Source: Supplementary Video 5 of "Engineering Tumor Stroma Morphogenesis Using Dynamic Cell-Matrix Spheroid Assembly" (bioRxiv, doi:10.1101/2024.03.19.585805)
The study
The authors culture colorectal cancer cell lines in ultra-low attachment round-bottom 96-well plates, with or without small amounts of extracellular matrix (decellularised pig small intestine submucosa, Type I Collagen or Matrigel), and use live imaging to compare how the cells behave over time.

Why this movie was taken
It is the no-matrix control for CT26, a mouse colorectal cancer line. Cells were seeded as a single-cell suspension (2,500 per well in this study) in RPMI with 10% serum, with no matrix added. One well is shown in a single greyscale panel that looks like transmitted light; there is no fluorescent marker. Imaging used a 10x objective at 37°C and 5% CO2, began within 5 min of plating, and took one image every 15 min, pausing for feeding. The file name says days 0 to 3, but 192 frames at 15 min would be about 48 h, so the exact span is unsure. No clock or scale bar is visible in the frames supplied.

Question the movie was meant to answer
How do CT26 cells without added matrix arrange themselves in the well over the first days, and with what timing?

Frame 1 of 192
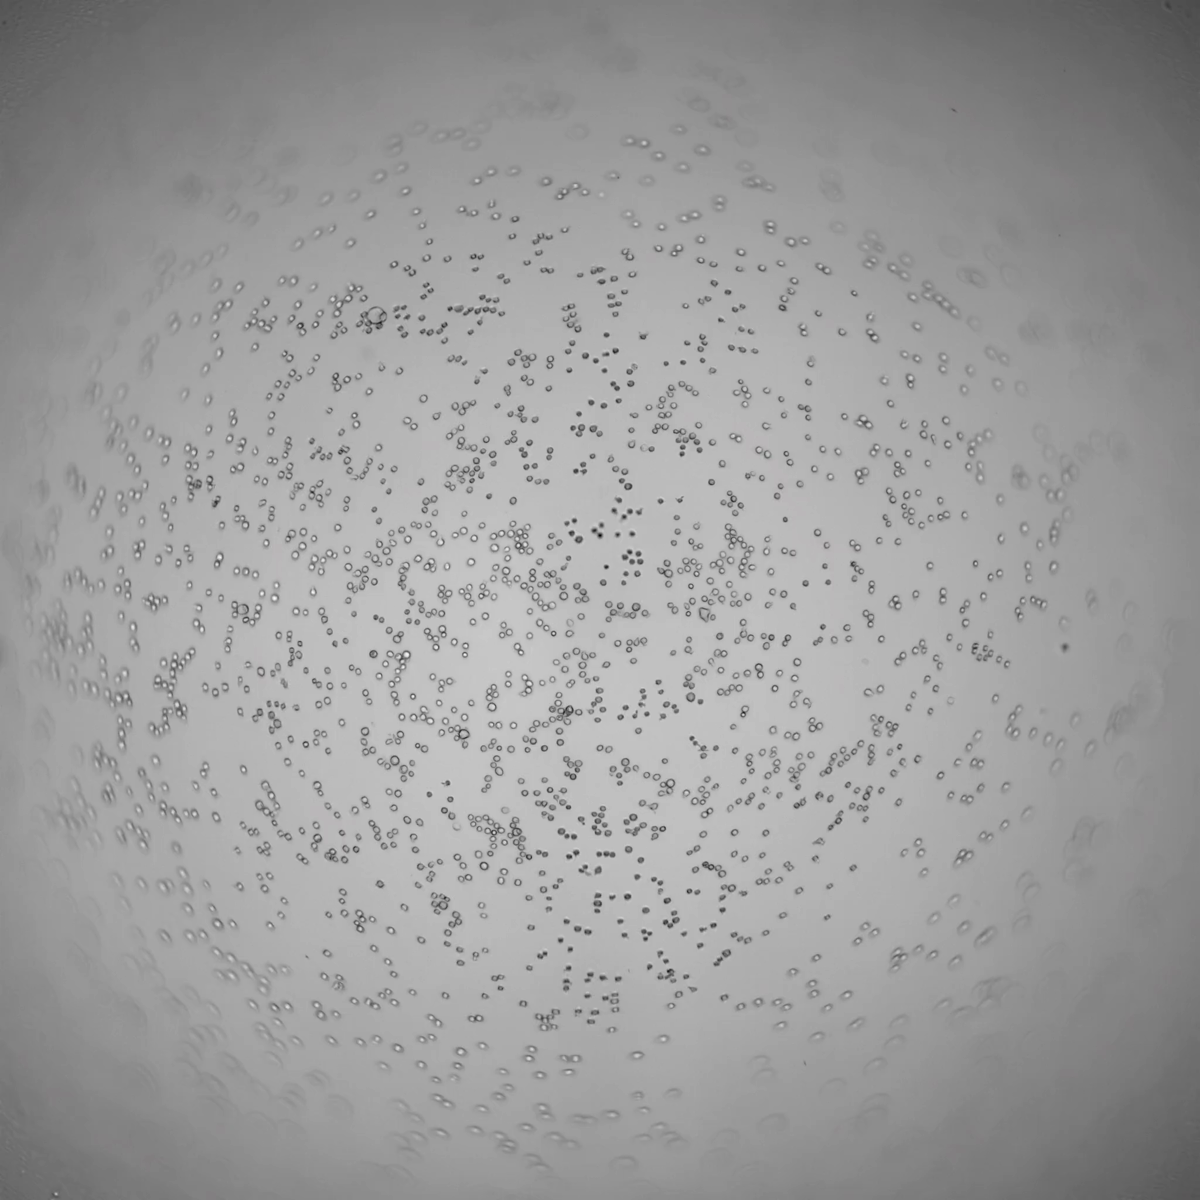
CT26 cells, a mouse colorectal carcinoma line that normally grips a dish through integrins and spreads, have just been dispensed into a round-bottomed well whose ultra-low attachment surface gives them almost nothing to hold. In such wells, gravity and the curved floor generally bring cells together; cell–cell adhesion then holds them, and actomyosin tension can pull a loose aggregate into a compact spheroid. In many epithelial lines E-cadherin supplies much of that adhesion, but CT26 cells do not express it (PMC11079191, PMC10044868), so they must rely on other adhesion molecules, such as integrins bridged by matrix the cells secrete or serum supplies. With no collagen, SIS or Matrigel added as extra bridging ligand, this control asks how far and how fast CT26 cells get on their own.

At this point, minutes after plating, the population is still a dispersed suspension. Nearly all cells are separate, round and smooth-edged, with no visible spreading, as expected of freshly detached cells. The doublets and small groups scattered among them could be chance contacts, incompletely separated cells or first adhesions; one frame cannot say which. Cells cover the floor widely and continue up the curved wall, where they blur because they sit above the focal plane. The darker cells in a central band probably reflect focus or lighting, so I would not read them as dying.

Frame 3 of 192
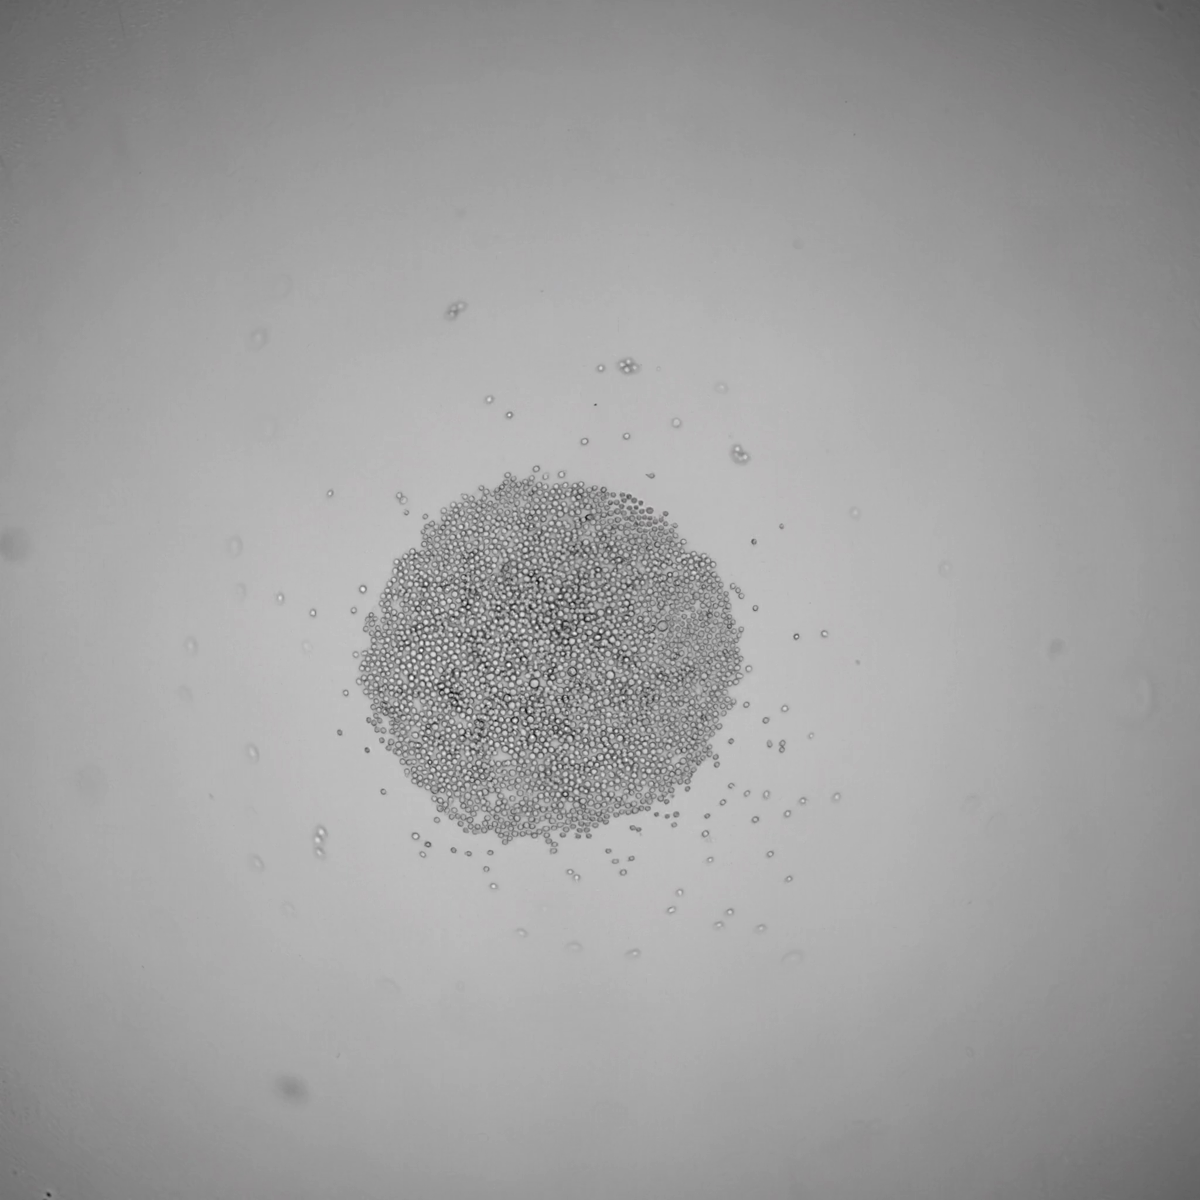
Gravity and the curved floor have gathered the CT26 cells into one round, crowded disc at the lowest point of the well within about half an hour. Most of the gathering happened in the first 15 minutes; over the next 15, stragglers joined and the rim sharpened. Many cells crossed dozens of cell diameters, far too fast for crawling, which in tumour lines is usually around a micrometre per minute or less. They must have sunk and rolled down a wall they could not grip.

This is packing more than tissue formation. The cells are still round and individually outlined, and the disc is no smaller than it was 15 minutes earlier, so there is no sign yet of actomyosin compaction. Darker patches and small gaps now break its even packing, perhaps from cells overlapping or beginning to stick. Crowding gives integrins and other adhesion molecules the contacts they need, but adhesion itself is not visible here.

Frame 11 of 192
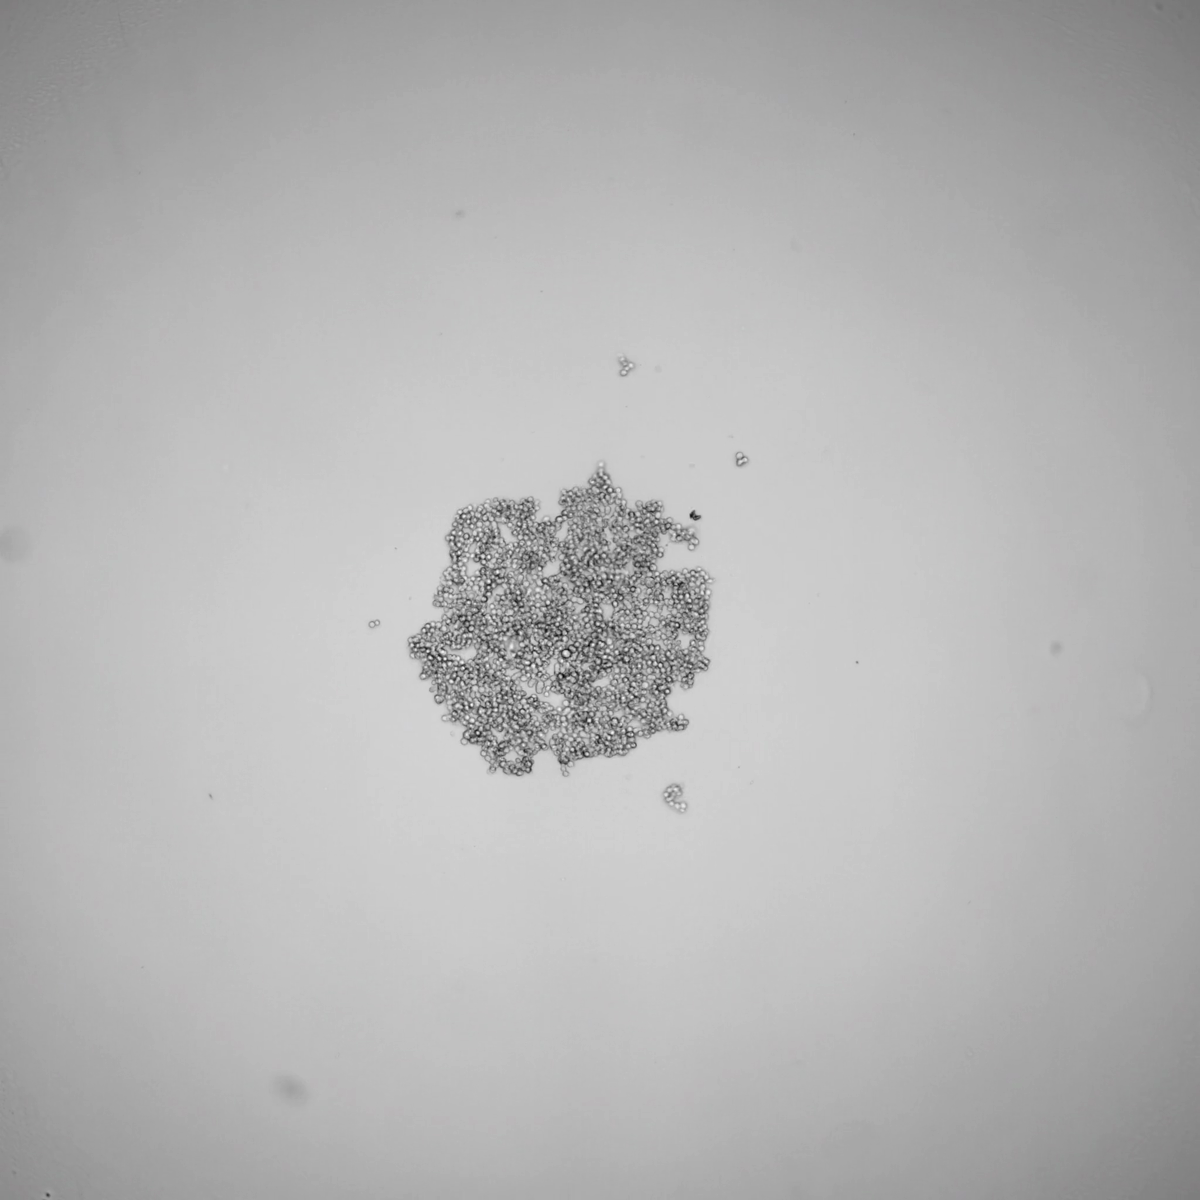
CT26 cells have begun sticking to one another, turning the packed disc into a loose, cohesive network over about two hours. Gravity alone should pack round cells evenly and close the gaps. Instead, cells draw into clumps and short chains, holes open and merge between them, and the rim breaks into lobes and notches. Adhesion is therefore the better explanation, and it needed no added matrix.

The network also shrinks to roughly four-fifths of its earlier diameter, faster in the first hour than the second. Cells gathering into contact and piling over neighbours could account for this; actomyosin pulling on new junctions probably helps, but tension cannot be seen directly. Because CT26 cells lack E-cadherin, the grip must come from something else: integrins bridged by serum or secreted matrix, another cadherin, or EMMPRIN, whose knockdown makes CT26 spheroids elongated instead of round (PMC11079191).

Most cells still look round and distinct, so this is aggregation, before true compaction. Stragglers have mostly joined, but several small clusters stay apart, suggesting that sliding down the shallow floor no longer gathers everything.

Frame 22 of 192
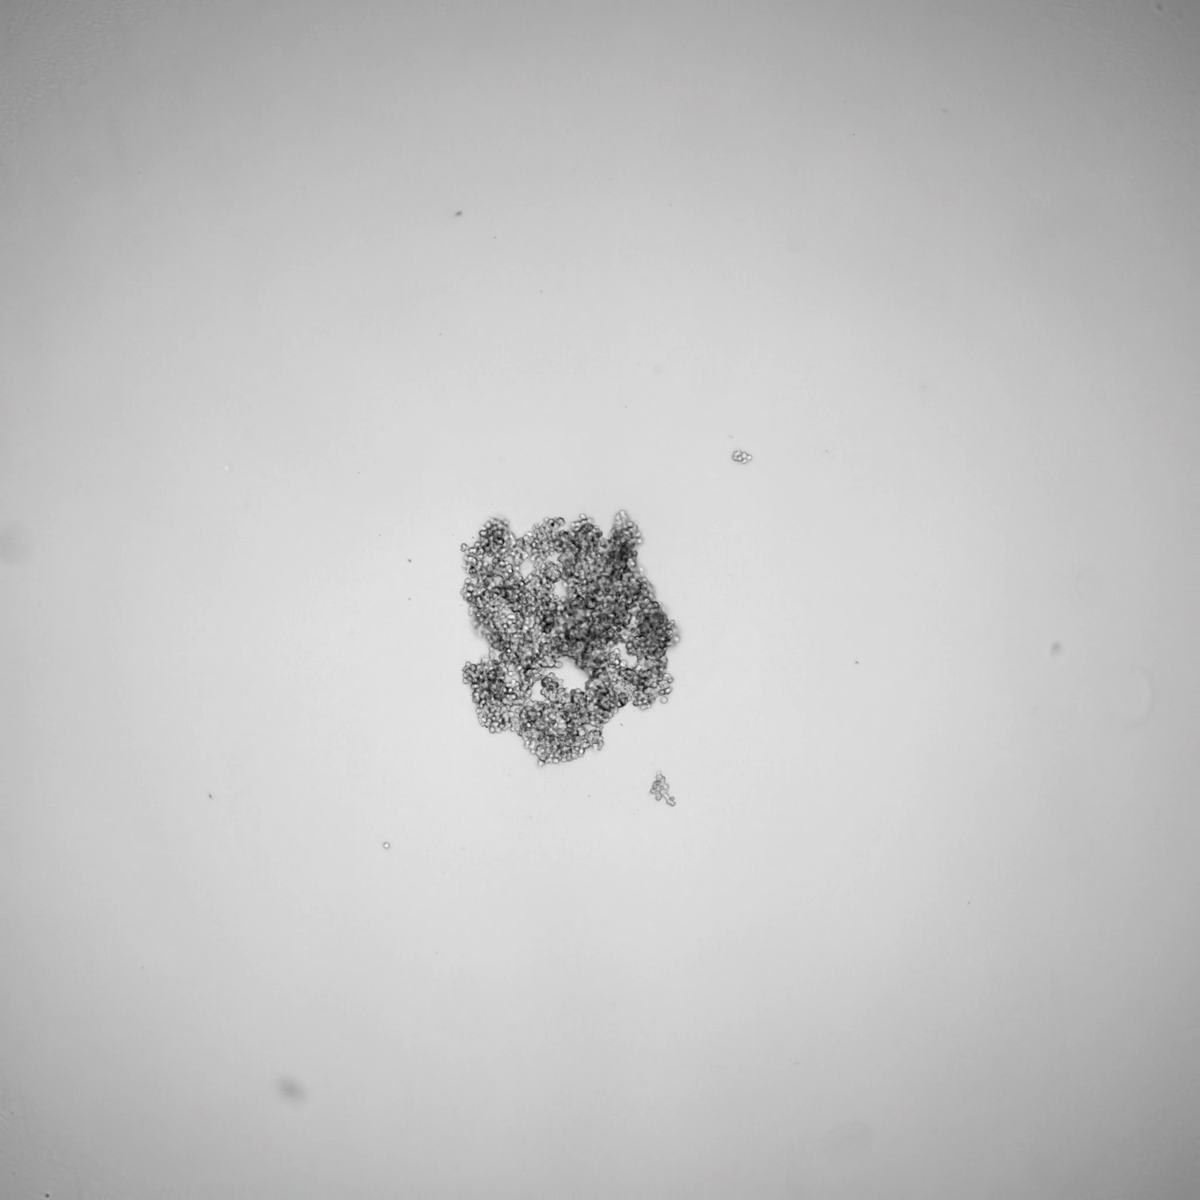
CT26 cells are now pulling their flat network into a thicker, multilayered aggregate, most quickly in the second half of this nearly three-hour interval. The aggregate falls to about four-fifths of its previous mean diameter, losing over a third of its projected area, while its optically dense area spreads from the centre toward one flank. That density probably means stacked cells scattering more light, and it does not by itself indicate death.

A large hole widens beside the thickening region even as the whole outline shrinks. Gravity alone should fill such a gap, so this strengthens the case for contraction: actomyosin tension transmitted through cell–cell contacts probably draws cells into the stronger clumps and opens the weaker strands. Cells climbing over neighbours would also contribute. Outlines remain visible and the rim lobed, so compaction has begun but is uneven.

The outlying clusters rearrange internally, suggesting their bonds can still shift. One sits almost still for nearly two hours, then moves rapidly to the aggregate and apparently joins it, so an occasional cluster can still slide down the shallow floor.

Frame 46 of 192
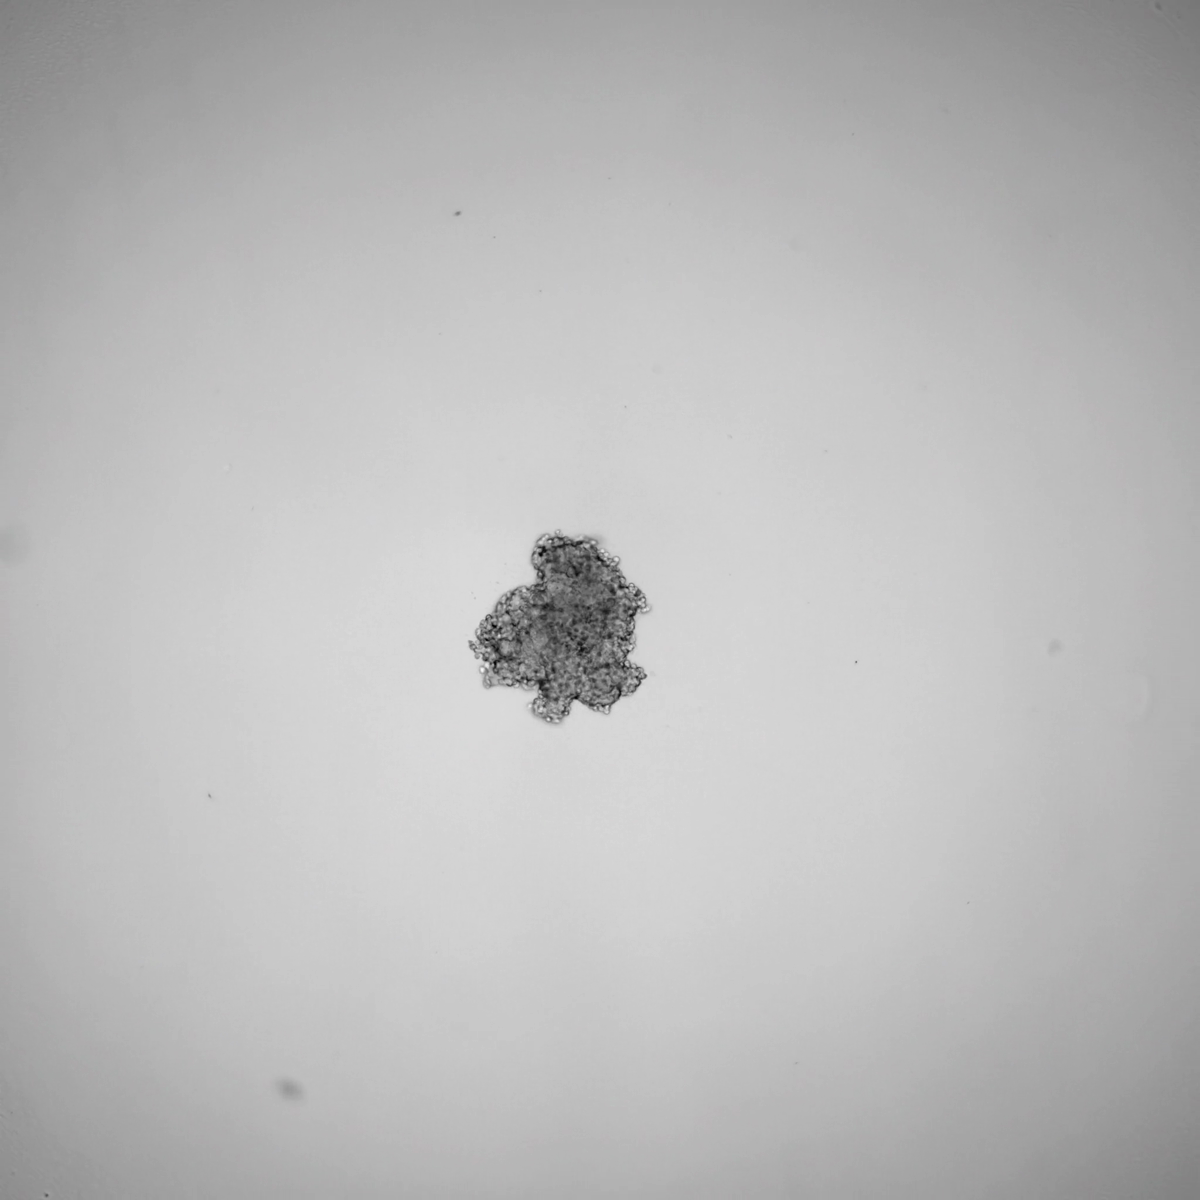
CT26 cells are turning their perforated network into a continuous, compact mass. Over about six hours, the aggregate's projected area falls to a little over half. Most of this happens in the first four hours, as gaps shift, narrow and disappear and the separate arms are drawn into the thicker region, some lifting out of the focal plane on the way; the last two hours bring only slow tightening. Such inward folding fits actomyosin tension acting across increasingly firm cell–cell contacts, with cells also stacking upward.

Individual outlines fade in the interior, probably because cells press closely together and overlap in depth, while rounder cells remain distinct at the rim. The lobes persist: a freely flowing tissue would round up quickly under its own surface tension, so cells probably exchange neighbours too slowly to erase them within these few hours. Adhesion without added matrix has therefore produced cohesion, but not yet a smooth spheroid.

The outlying clusters disappear one after the other, probably by joining the mass. As the first vanishes, a short fringe of cells appears on the nearest part of the rim, as if it had just attached; the second leaves between two images and its contact is not seen.

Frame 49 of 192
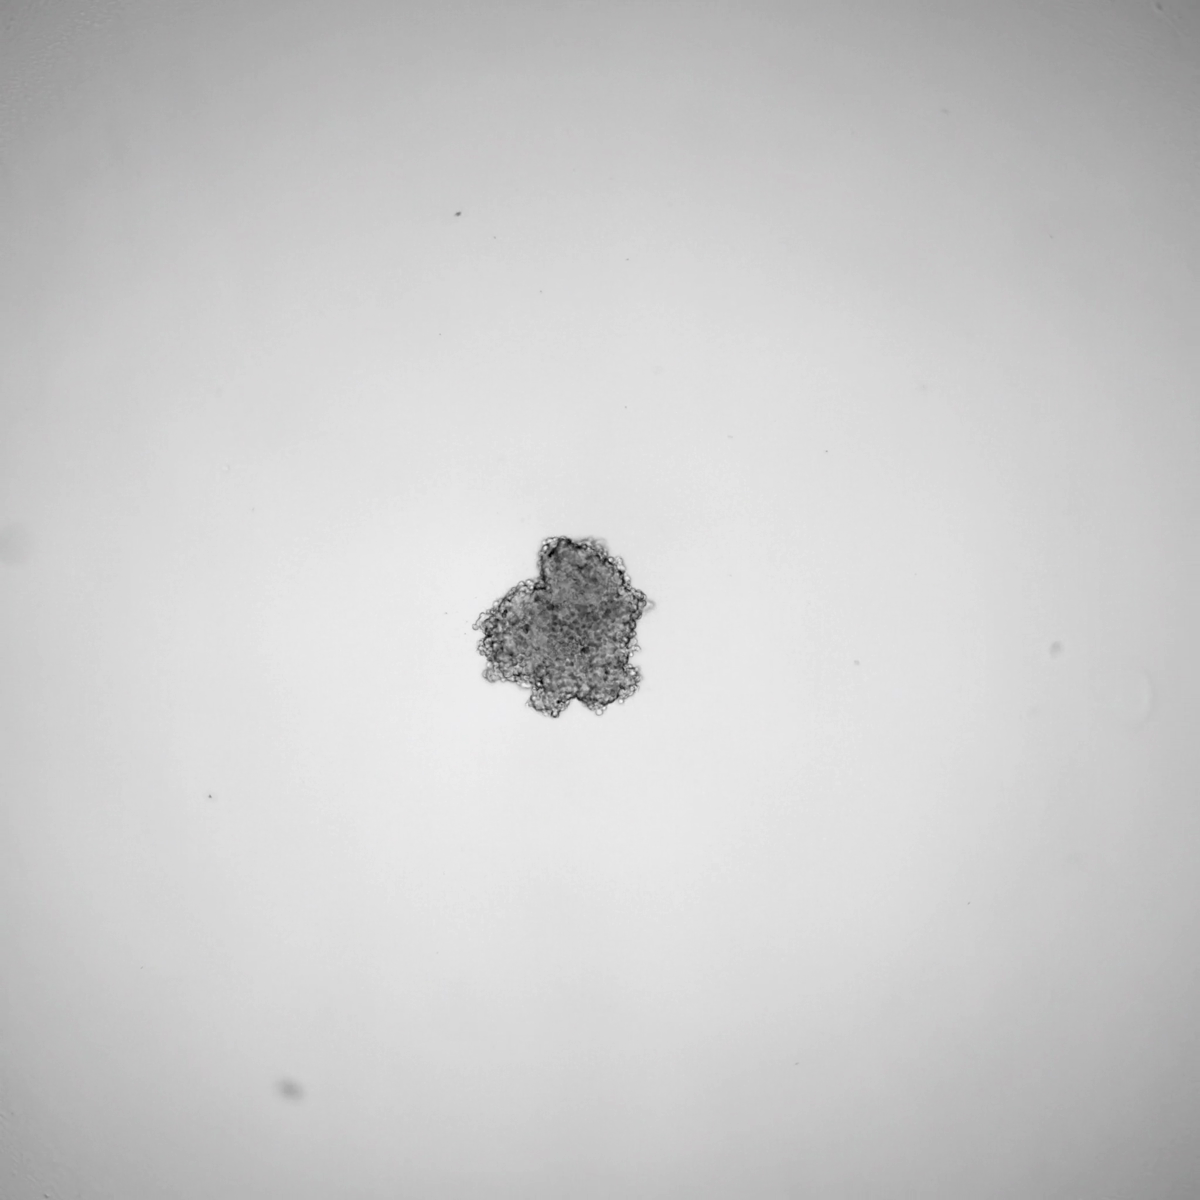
CT26 cells keep tightening their aggregate slowly about 12 hours after plating, now by drawing in its projecting lobes more than by shrinking the whole mass. Over these 45 minutes the long axis shortens by only about 3%, while the width hardly changes. The small lobes along one end pull closer to the body, and the paler patch between the flank lobe and the core becomes less distinct, probably as cells close gaps or stack there.

Cells at the base of each lobe are probably enlarging their contacts with neighbours under actomyosin tension, which would pull protruding groups inward. Small local rearrangements could do the same, and a slight tilt of the aggregate could account for some of the shortening. The deep notches and main lobes remain, so rounding is slow but has not stopped. Loosely attached round cells still fringe the rim, which suggests weaker bonding there than inside.

